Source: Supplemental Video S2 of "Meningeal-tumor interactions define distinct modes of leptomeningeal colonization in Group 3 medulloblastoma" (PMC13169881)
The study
The authors build a culture model of the leptomeninges, the thin membranes around the brain and spinal cord, to study how medulloblastoma, a childhood brain tumour, colonises them. Human medulloblastoma cells are placed on a layer of primary human meningeal cells (HMC, leptomeningeal fibroblasts) in DMEM/F12 without serum or growth factors, mimicking nutrient-poor cerebrospinal fluid.

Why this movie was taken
It is one of four long-term live recordings of HMC-tumour co-cultures. Four tumour lines were used (D425, MED411, MED2112, CHLA-01-MED); the file does not say which is shown, though list order would suggest MED411 (unsure). It is a single greyscale transmitted-light panel, apparently from an Incucyte SX5, with no fluorescent marker, so the two cell types are not labelled. The printed clock runs from 0 d to 8 d, about 4 h per frame (estimated from the frame count). Field 1.51 x 1.10 mm; scale bar 400 µm.

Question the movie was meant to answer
How do the tumour cells and the meningeal cell layer behave and interact over days in shared culture?

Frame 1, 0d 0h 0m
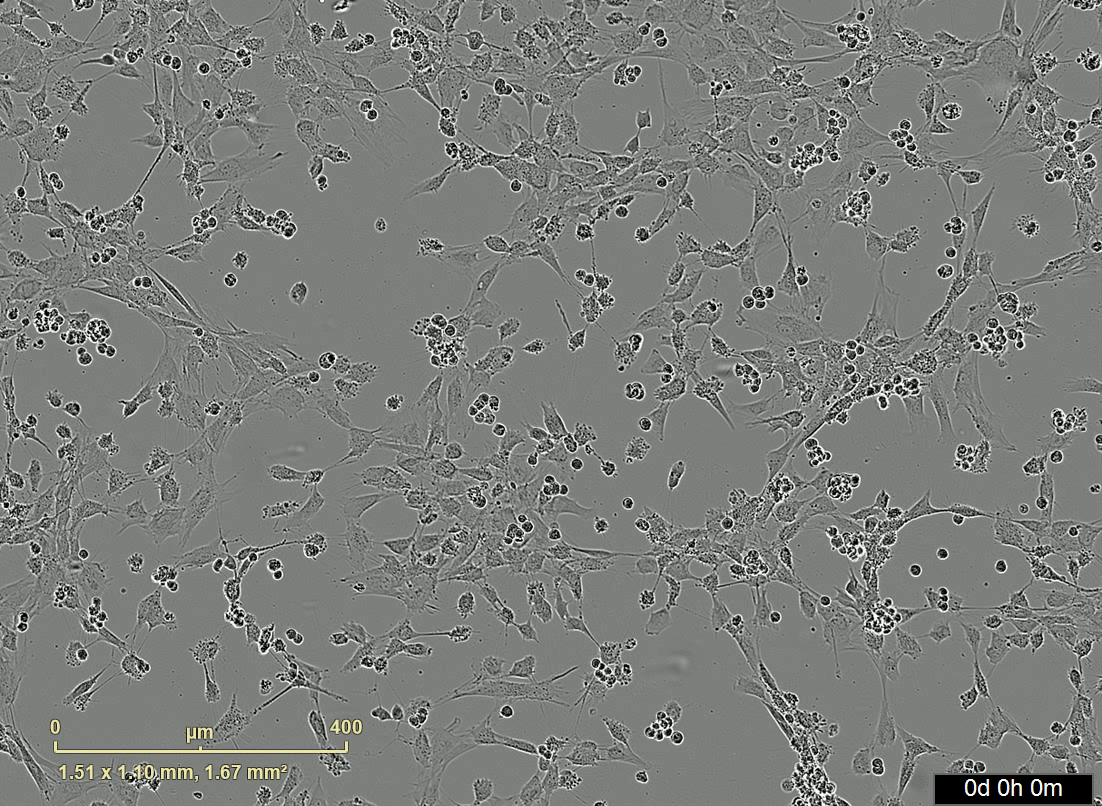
The system is a two-cell model of leptomeningeal metastasis. In the body, leptomeningeal fibroblasts build the pia and arachnoid, laying down collagen- and laminin-rich matrix and secreting growth factors into the fluid around them. Medulloblastoma cells shed into cerebrospinal fluid find little nutrient or mitogen there, so settling on this layer probably offers both anchorage and trophic support. The serum-free medium recreates that scarcity, and the recording asks whether the tumour cells stay rounded, attach, spread or multiply, and whether the fibroblasts tolerate them.

With no label, I assign identity by shape. The flat, polygonal to spindle-shaped cells with long processes are most likely HMCs. They touch one another in cords and patches but leave wide bare areas, so the layer is an open network, not a closed sheet. The compact, refractile round cells, roughly 12–15 µm across, are probably tumour cells, single or in grape-like clusters. Many clusters rest on or against fibroblast cords, though some round cells lie on bare plastic; one frame cannot separate preferential adhesion from chance settling.

Many smaller cells have granular, knobbly surfaces. These could be fibroblasts retracting or blebbing without serum, or tumour cells beginning to attach, and some round cells may be dying or dividing HMCs.

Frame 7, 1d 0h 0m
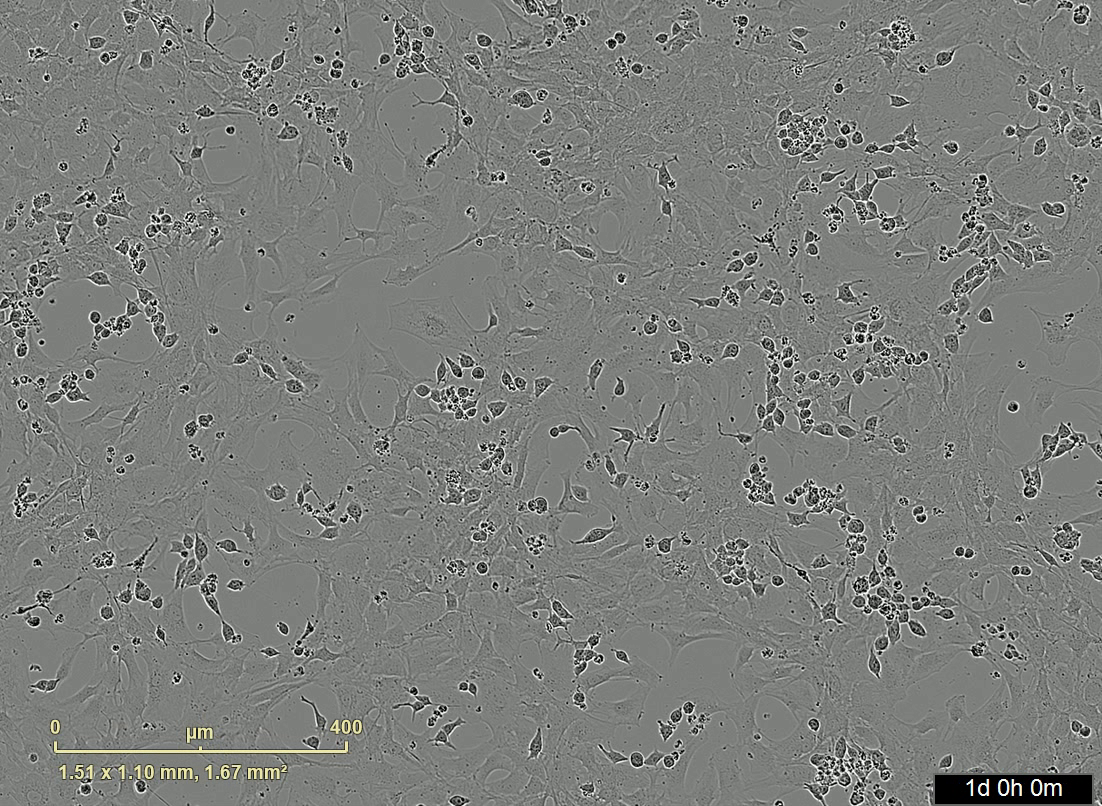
The fibroblasts re-spread and turn an open network into a thin, nearly continuous carpet. Most of this happens within the first 4 h: knobbly cells and tight cords flatten into broad, faint lamellae across formerly bare plastic, leaving a few gaps. That is too fast for division, so existing cells are enlarging their footprint, probably through integrin adhesion and Rac/Arp2/3-driven protrusion. Serum withdrawal has not made them collapse. The earlier suggestion of starvation-driven retraction now looks unlikely; those cells were probably still spreading, or recovering from handling.

The presumptive tumour cells attach too. From 4–8 h many round cells become teardrop-shaped or angular with short processes, while others stay round. They shift and regroup between frames but stay compact and phase-dense, mostly as clusters and chains on the fibroblasts; with so little bare surface left, this doesn't prove preference. Small granular fragments suggest some cells have died, of which type is unclear. Net tumour growth is not evident yet.

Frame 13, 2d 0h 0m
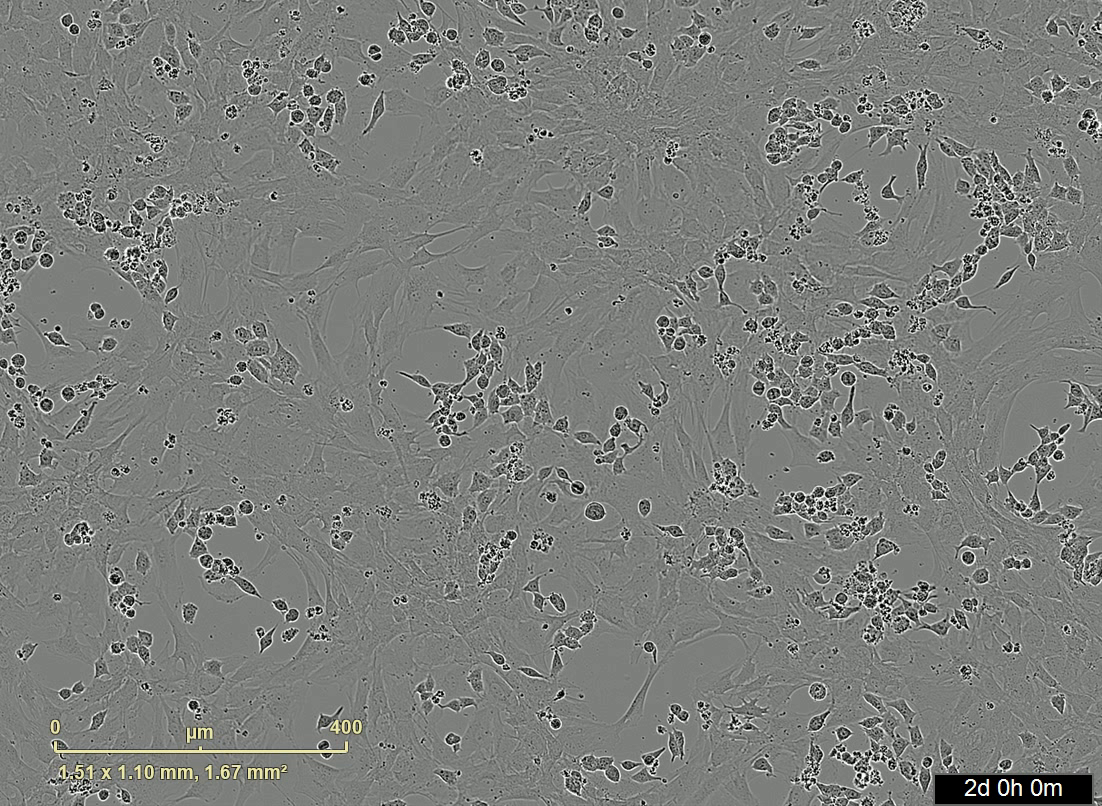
The tumour cells are shifting from scattered attachment to a collective arrangement. Over this day many presumptive tumour cells join denser islands and chains, with angular, tapered bodies pressed against neighbours. Islands largely hold their positions while their outlines and members change between frames, which suggests local crawling and cell-cell adhesion, probably cadherin-type, rather than passive drift. Their population looks modestly larger in places. Large, smooth round cells could be in mitosis, but at 4 h sampling I cannot separate division from regrouping.

The fibroblasts stay spread and many lengthen into aligned, sweeping bundles. Smooth, curved margins around gaps suggest that actomyosin tension is pulling the layer taut. Several of these openings persist or reshape, so "nearly continuous" overstated the earlier coverage. Tumour chains line some gap edges and extend into them, so these cells do not strictly need fibroblasts beneath them. Granular remnants within islands suggest some death, with no general collapse of either population.

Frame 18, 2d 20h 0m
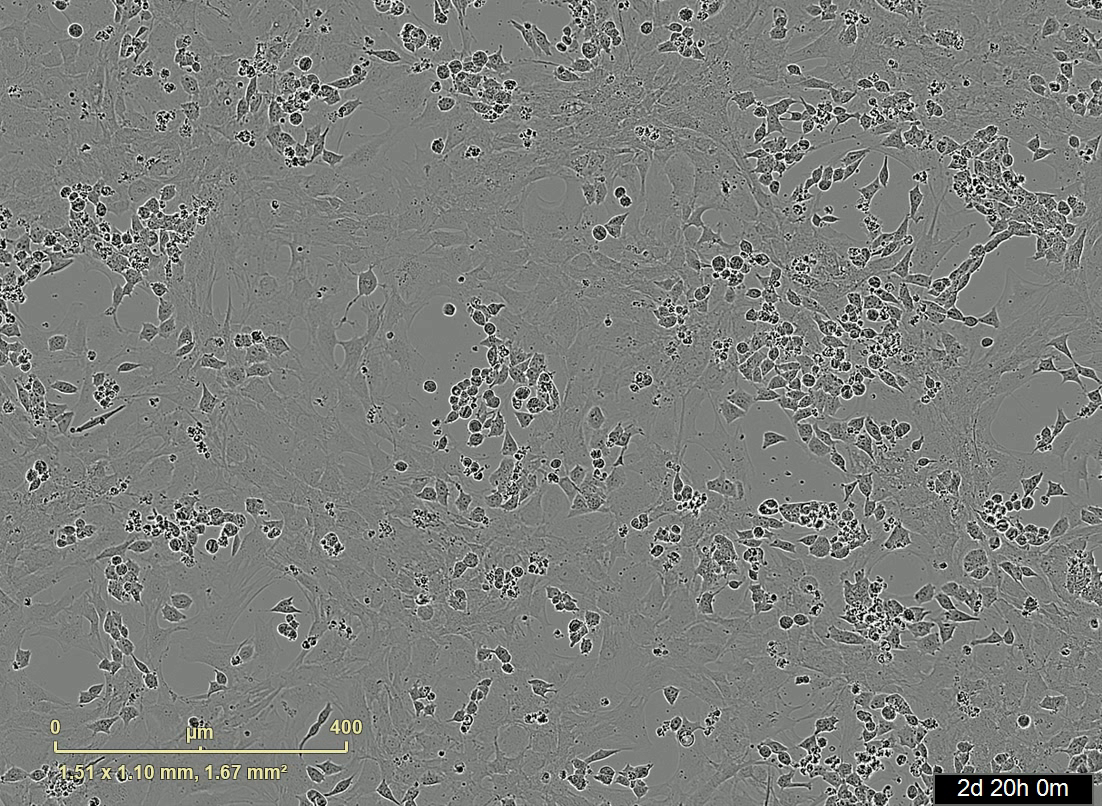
The tumour cells are now multiplying as well as regrouping, and in one place the divisions can be followed. In the sparse upper-central layer four angular cells stay apart until 2d 12h. By 2d 16h one has rounded up, and by 2d 20h two have become pairs, the lower cells have gained a third, and one round cell carries a dark central bar, as at metaphase. Four cells have become seven, with no neighbour close enough to have crawled in.

The same growth probably feeds the right-central area, where loose chains thicken stepwise into a dense island of angular, closely packed cells, and the strand bordering the neighbouring gap tightens into a file. Compact cells cover about 24% of the field at 2d 0h and nearly 30% at 2d 20h. If these are tumour cells, they are cycling without added serum. Fibroblast-derived factors may help: IGF1 alone is mitogenic for medulloblastoma lines in other work (PMC4891740), but with no tumour-only control here that is a guess.

Cells in the right-hand gap stretch and shift along its edge. Granular clusters persist within islands, probably dying cells. The fibroblasts stay spread.

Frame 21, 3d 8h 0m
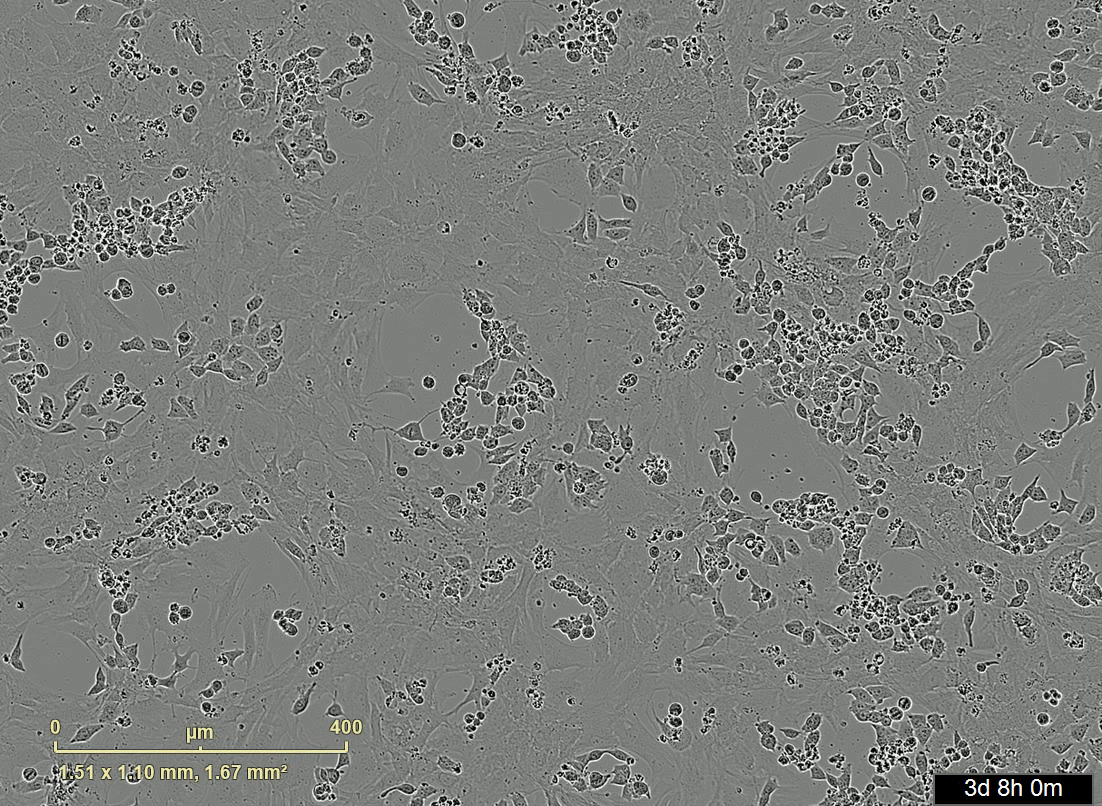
The tumour cells complete a round of division, and their islands now show more loss inside. In the upper-central layer the barred cell divides by 3d 0h, so the four isolated cells of 2d 12h are now eight, all re-spread into flat, angular shapes by then and still eight at 3d 8h. Each founder has divided once, so this group grew by proliferation, not by recruitment. A similar patch on the left side broadens around several rounded, barred cells. Enlarged round cells with dark bars are also prominent at 3d 0h and 3d 4h near the lower-right island and mostly gone by 3d 8h, as expected if they finished mitosis.

In the large right-central island, angular cells give way to a persistent core of small, knobbly, refractile bodies, probably apoptotic, while angular, intact cells remain along its lower edge. Local crowding or nutrient shortage could explain this, though blebbing or piled-up live cells could look similar.

The fibroblasts remain spread. Some gaps look more open, and a small smooth-edged one is apparent near the lower-right island, probably from contractile tension, though tumour pulling is possible.

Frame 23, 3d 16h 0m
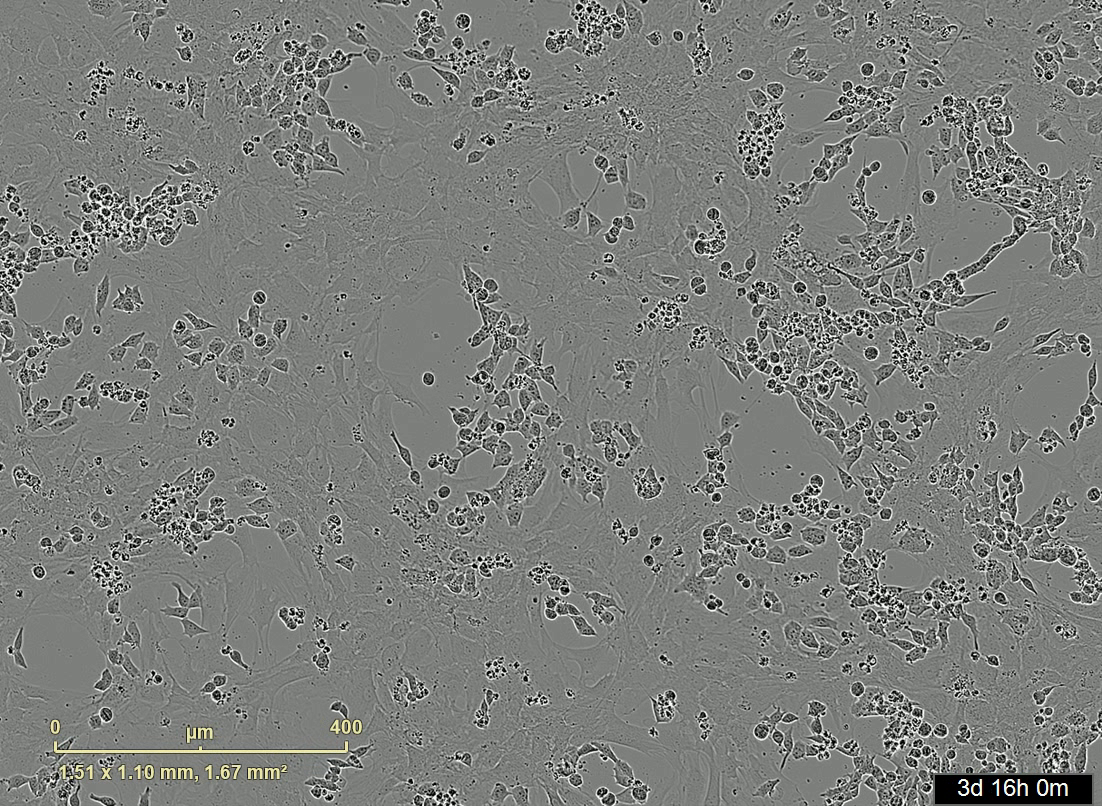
The tumour cells enter another round of division while their loose strands are pulled into tapered files. In the upper-central patch, the eight flat cells seen since 3d 0h start to round up together: by 3d 16h two at its top carry dark metaphase-like bars and those at its lower right have become close round pairs. That is about 20 h after the patch finished its last divisions, so the cells there cycle in roughly a day. A thin process, probably a retraction fibre, stays stretched across the smooth-edged opening beside them.

The chain crossing from the right-central island to the upper-right cluster changes from distinct rounded cells into a smooth, narrow cord over 8 h. Cell-cell adhesion coupled to actomyosin pulling probably drives this, though movement of the fibroblasts at its ends could also stretch it. Below the island, intact cells elongate along the gap margin, and many round cells beside the central gap become angular.

The island keeps its knobbly core, which supports death over brief blebbing, while the knobbly cluster below the neighbouring gap loosens. Compact-cell area still rises, so division outpaces loss overall.

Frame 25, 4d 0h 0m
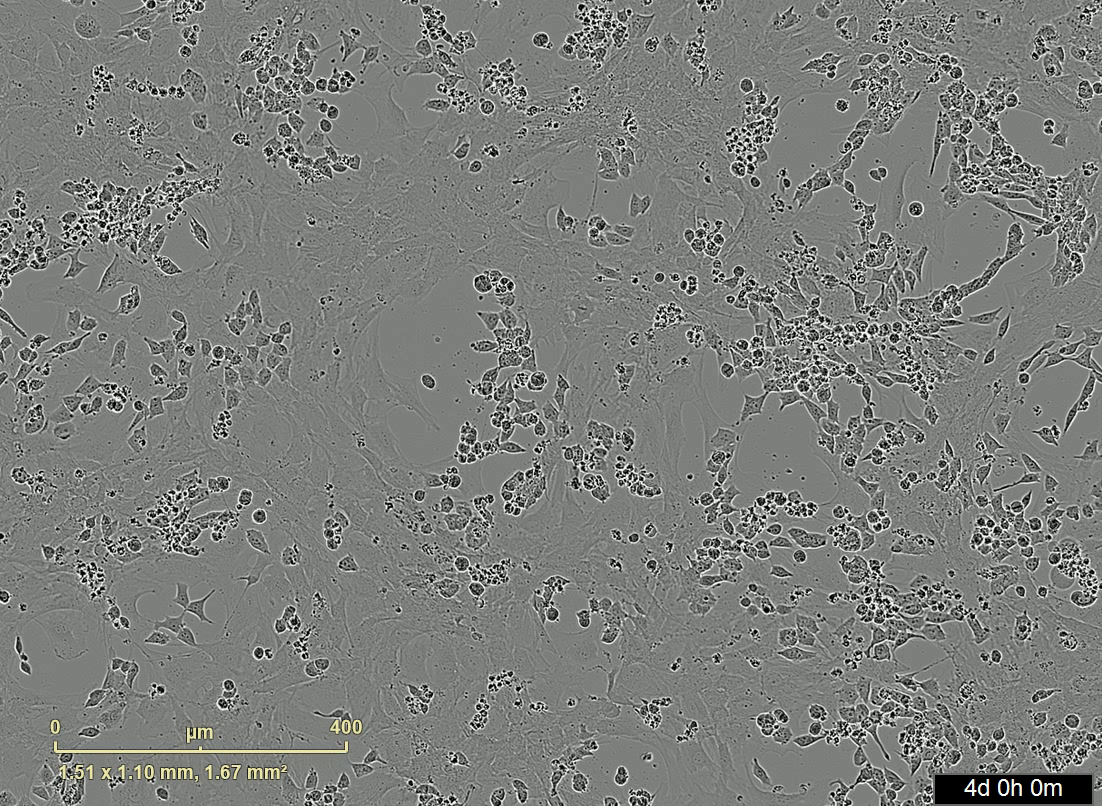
The tumour cells keep dividing in the open layer while the right-central island comes apart at its margin and its core deteriorates. In the upper-central patch barred round cells at 3d 20h give way to pairs, and a single flat cell at the opening's right edge becomes two by 4d 0h. The patch now holds about fourteen cells, against eight at 3d 12h. Compact-cell area across the field still creeps up, from about 33% to 35%, so growth continues despite local loss.

The compact file along the gap below the island breaks into separate angular and star-shaped cells, some reaching into the gap, whereas knobbly, refractile bodies occupy a broader band inside. That persistence and spread strengthen the case for death in the core, with survivors probably crawling outward, though rounded live cells are mixed in.

The cord's far end swells, and only a thin thread now ties it to the upper-right cluster. At the far-right gap, cells stretch into tapered files, while the chain beside the central gap breaks into rounder clumps, so elongation is local and reversible. The knobbly cluster below the island's gap regains a tight string of refractile round cells.

The fibroblasts remain spread and the main gaps persist.

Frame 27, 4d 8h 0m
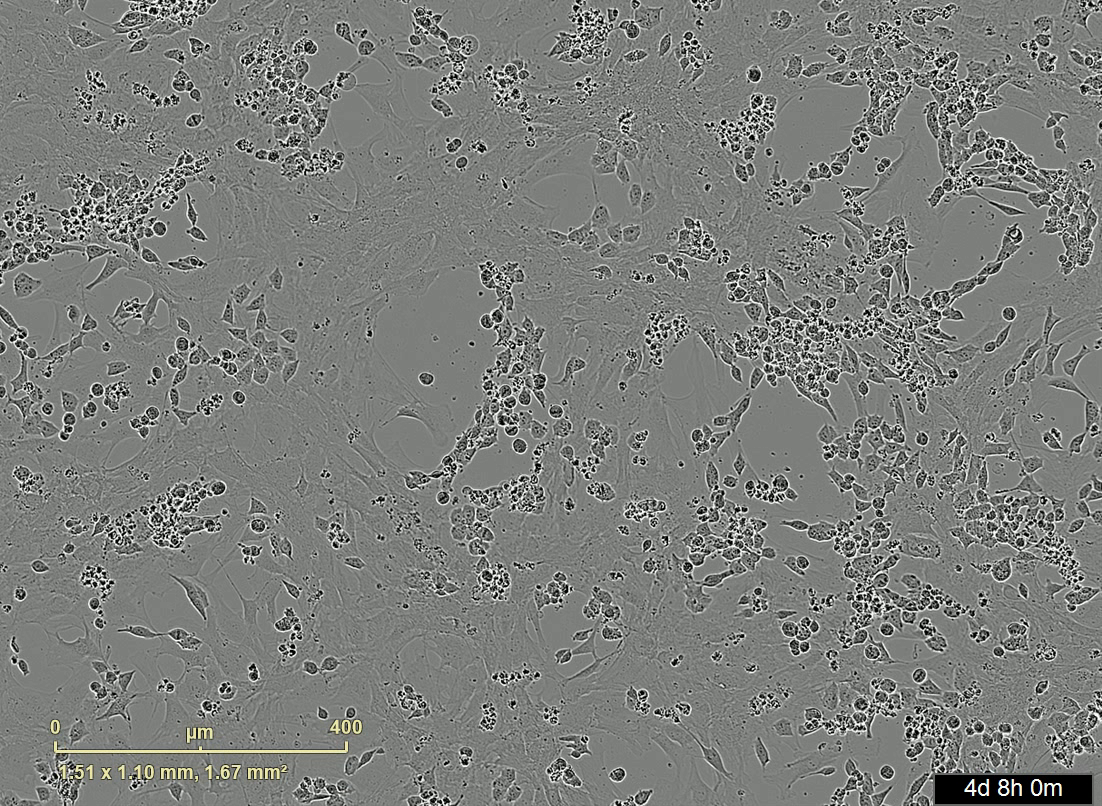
The tumour cells are rebuilding intact groups around the deteriorating right-central island. Beneath it, along the gap, a loose mix of angular cells and knobbly clumps becomes a patch of closely packed, mostly intact cells by 4d 8h. The cluster farther right also fills with angular cells. Outward crawling from the island and division could both contribute. The core remains crowded with small refractile bodies, consistent with continuing death, so loss and local gain still coexist.

The island itself draws into a more compact mass rather than dispersing, so "coming apart" overstated its fate. Cells at its lower-left margin now form a tapered file along the gap. Beside the central gap, separate clumps line up within 4 h and then thicken into a nearly continuous band, reversing their earlier break-up. Renewed cell-cell adhesion and actomyosin pulling probably drive this.

The fibroblasts stay spread and the main gaps persist, so tumour remodelling has not caused general collapse of the layer.

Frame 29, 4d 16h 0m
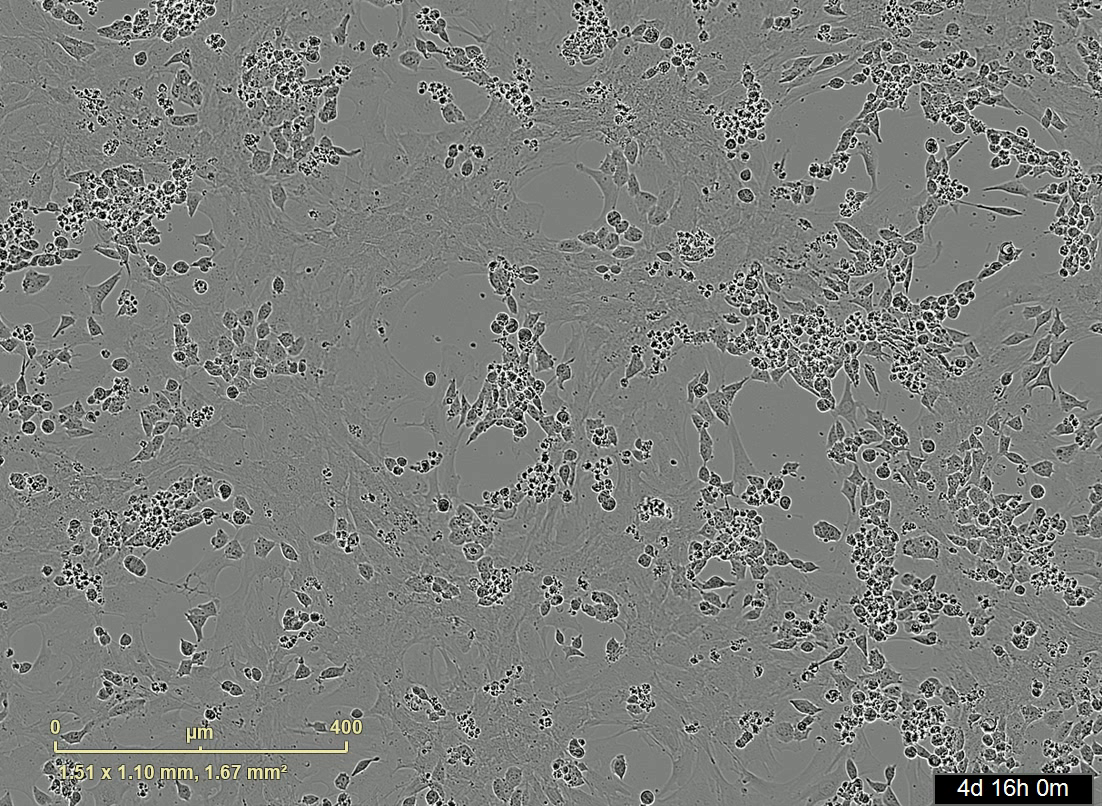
The tumour cells' strands are failing under their own tension, and the cells then re-form contacts locally. By 4d 12h the cord from the right-central island has broken: its near part shortens into a stub of rounded cells, leaving a short tapered fragment in the gap. By 4d 16h the two ends have drawn closer again. Actomyosin pull exceeding cell-cell adhesion would fit, though weak anchorage or death of a linking cell could also break it. The cord's far end was already free at 4d 8h, so it was no longer bridging to the upper-right cluster.

The band beside the central gap also opens along its lower-left arm, and its remaining cells bunch into roughly parallel spindles. The upper-right file thins, leaving angular cells and a knobbly clump.

Below the island, angular cells spread out among several large, smooth round cells, possibly in mitosis. The island's knobbly core persists, consistent with continuing death. The fibroblasts remain spread, so these failures involve tumour contacts more than general layer loss.

